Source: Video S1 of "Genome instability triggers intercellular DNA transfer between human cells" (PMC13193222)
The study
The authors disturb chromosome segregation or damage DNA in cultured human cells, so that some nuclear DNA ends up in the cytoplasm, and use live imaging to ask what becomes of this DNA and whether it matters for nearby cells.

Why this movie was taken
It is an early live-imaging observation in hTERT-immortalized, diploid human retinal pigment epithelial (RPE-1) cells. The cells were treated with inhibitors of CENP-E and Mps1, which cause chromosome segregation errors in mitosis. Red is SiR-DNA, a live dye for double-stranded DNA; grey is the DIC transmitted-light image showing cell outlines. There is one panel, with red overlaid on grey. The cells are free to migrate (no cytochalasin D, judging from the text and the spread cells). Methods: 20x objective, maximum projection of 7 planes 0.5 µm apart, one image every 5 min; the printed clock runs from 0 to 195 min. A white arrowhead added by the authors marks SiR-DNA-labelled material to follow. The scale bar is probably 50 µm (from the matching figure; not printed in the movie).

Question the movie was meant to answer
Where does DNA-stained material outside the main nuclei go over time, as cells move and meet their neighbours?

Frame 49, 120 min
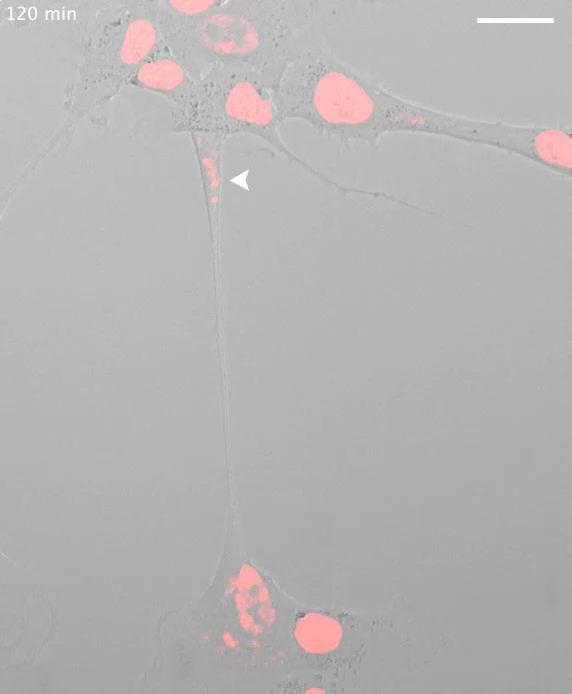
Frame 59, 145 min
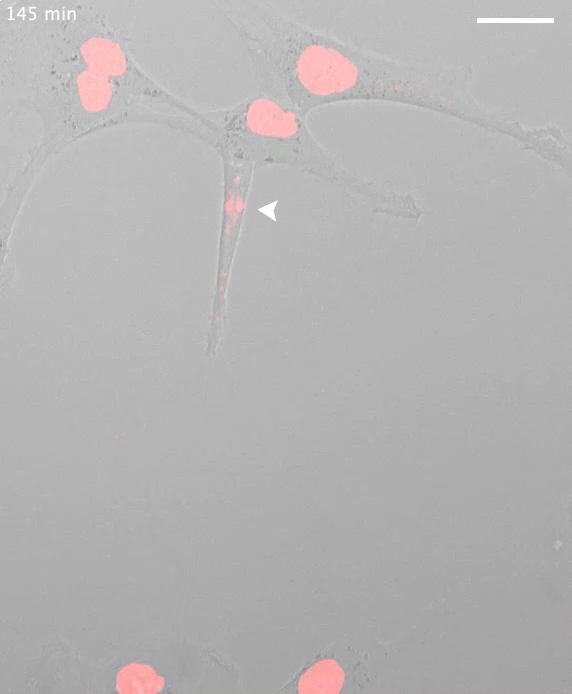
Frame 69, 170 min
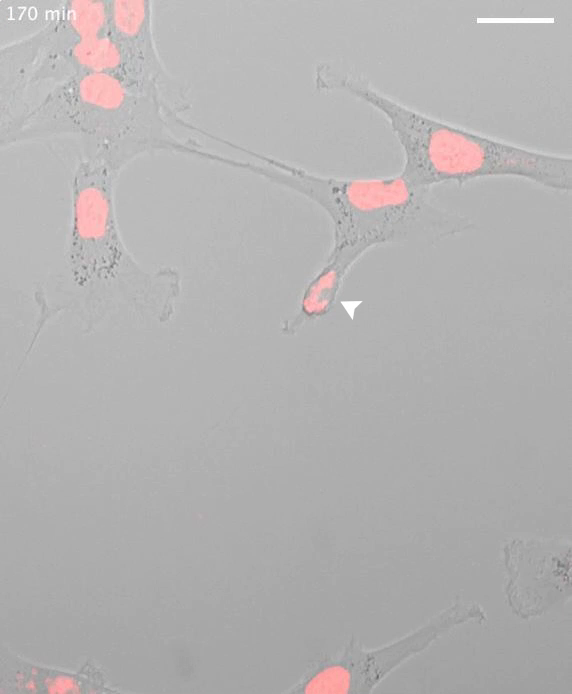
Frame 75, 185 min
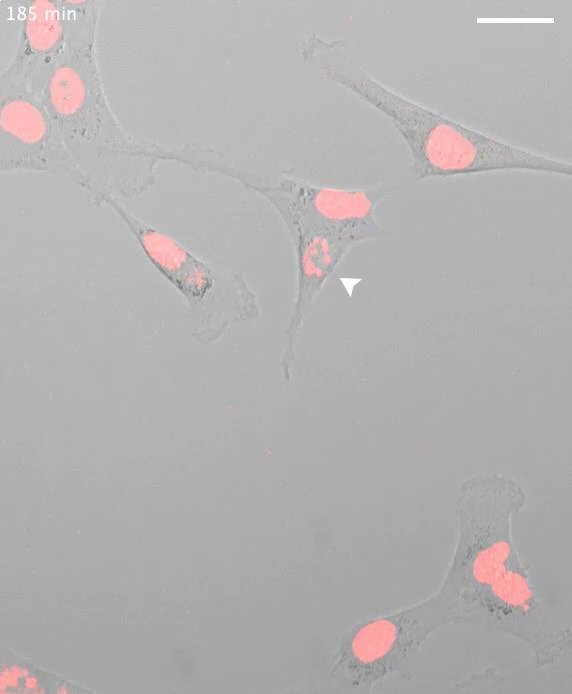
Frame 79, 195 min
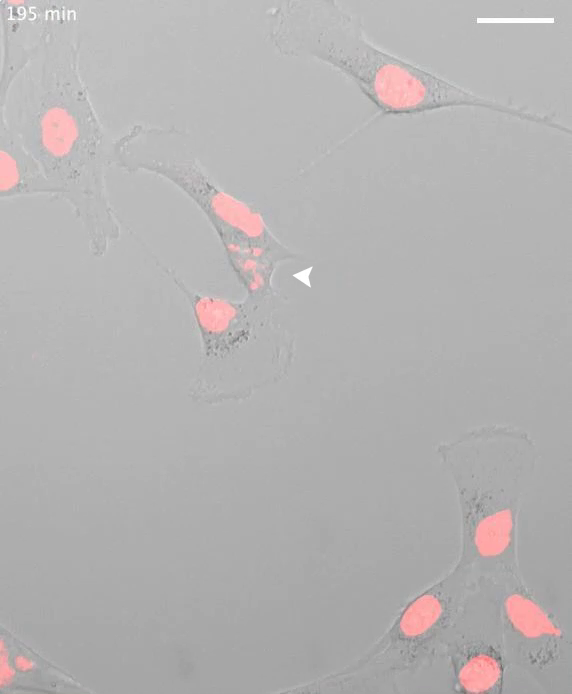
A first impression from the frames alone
The border at the stub's base fades before the stub recoils, suggesting membrane continuity came first. Seen: a border crosses the stub's base up to about 145-155 min; by about 160 min the neck runs smoothly into the upper cell; only after that, at 165-170 min, does the tip let go and the stub shorten onto the cell. Inference: if cytoplasmic continuity opened first, the stub would have become a process of the recipient and been retracted as one, which fits fusion (or resealing between the two membranes) better than engulfment of a roughly 70 µm fragment. DIC border loss alone is weak evidence, since tilt or tight adhesion could hide an edge.

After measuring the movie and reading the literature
Fragment's border dims before it snaps back
In one filmed case, a DNA-carrying piece left behind by one cell loses its visible border with a neighbour shortly before it snaps back onto that neighbour, but transmitted-light images cannot tell whether the two had really joined.

What is untested comes first: nothing in this movie reports membrane or cytoplasmic continuity, and the event is one stub in one movie.

The donor migrates away, its process thins and breaks by about 135 min, and a nucleus-free stub carrying DNA remains attached to the neighbour. The first reader saw the border at its base fade before recoil and inferred that the membranes had joined.

The sequence is partly confirmed. A line crosses the base at 140-150 min (bright 9.2, 4.7, 7.8; step 19.6, 16.1, 13.7) and is at the level of the stub interior at 160 min (1.1; step 6.2). At 155 min the bright line is gone but dark and step signals stay high, perhaps from a granule. At 165 min a weak line is back (bright 6.1 against 3.5), matching a pale streak at the neck. Recoil then falls between 165 and 170 min, from about 221 to about 100 px (hand-read).

The inference cannot be decided. Against it, the line reached a similar minimum at 130 min and was strong again at 140 min, with no recoil. That is one image, and the dip depends on search range. The weak line at 165 min also speaks against a lasting opening, and no recipient granules enter before recoil, while the DNA moves away from the recipient. For it, a border between two nucleated neighbours never dropped to its local null in 6 of 6 images, though it dimmed (bright 4.2-10.0), and strong edges kept their contrast at all orientations, so rotation alone does not explain the loss. After recoil the DNA lies in a swelling with a dark rim on its sides and far end, none visible on the recipient side, and a thin tail beyond. This could be a swelling along one process, or a fragment pressed against the recipient.

I prefer changing overlap or adhesion of two thin sheets (about one in two, inference) over continuity opening before recoil (about one in four).

None of five other movies shows a comparable stub, and the membrane-labelled ones colour both cells alike. The paper's Fig 1A skips 125-165 min, and I found no discussion of fusion versus engulfment. Its reporter assay shows recipient cytoplasm can reach transferred DNA, in other cells. Wide open-ended connections are known elsewhere. What remains unprinted is the order of dimming and recoil in one stub; a two-colour membrane or cytosol experiment is needed before it means more.

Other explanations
1) Membrane continuity opens at about 155-160 min, then the stub is retracted as a recipient process (about 27%). For: order of events in 1 of 1 stub; control border never fully lost (6 of 6 images); after recoil the dark rim round the DNA is U-shaped with no visible rim on the recipient side, and a tail persists. Against: earlier dip and return; weak line back at 165 min; no granule entry seen. 2) Already continuous from about 125-130 min, later lines being overlying lamella edges (about 8%). For: weak line at 130 min, recipient lamella over the donor process at 95-110 min. Against: strong lines at 140-150 min. 3) Other, including compression and hand placement (about 15%). Faint-line values are limited by compression; duplicates and drift cannot make the recoil. Whether enclosure after recoil is by fusion or engulfment is open under any of these: DNA lies loosely within the recipient outline only by about 190-195 min.

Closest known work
Nearest opened: PMC13193222 (source): same event, presented as nanotube transfer; left over is only the order of border dimming and recoil in one stub. PMC10112890 (opened passages): open-ended, syncytin-dependent tubular connections several microns wide, insensitive to endocytosis inhibitors; differs in cells, cargo (Cas9) and has no severed stub in the passages read. PMC13105407 (opened passages): review saying morphology alone cannot define a nanotube and continuity versus closed tip must be shown. Abstracts only, not opened: PMC9786993 and PMC12365025 (migrasomes left on retraction fibres and taken up by neighbours; smaller), PMC12341899 (enucleated cells can migrate).

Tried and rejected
Against my reading: (a) rotation against the DIC shear axis as sole cause (failed first run); (b) my eye impression that neighbour borders vanish and return: 6 of 6 control images stay above null; (c) my first claim that the stub line was absent at 125-135 min: it rested on a bright-only test that misses the dark line at 120 min; with dark and step tests only 130 min is at null. Base-range metric dropped because granules dominate it. In the first ridge test, recipient-side nulls reached 9.3 from granules, so even the 140 min line (8.9) does not exceed every null. Granule entry as a mixing clock: by eye, few granules, weak. Searches for severed fragments joining neighbours gave no direct match. The label 'artefact' was dropped because an optical cause was not demonstrated.

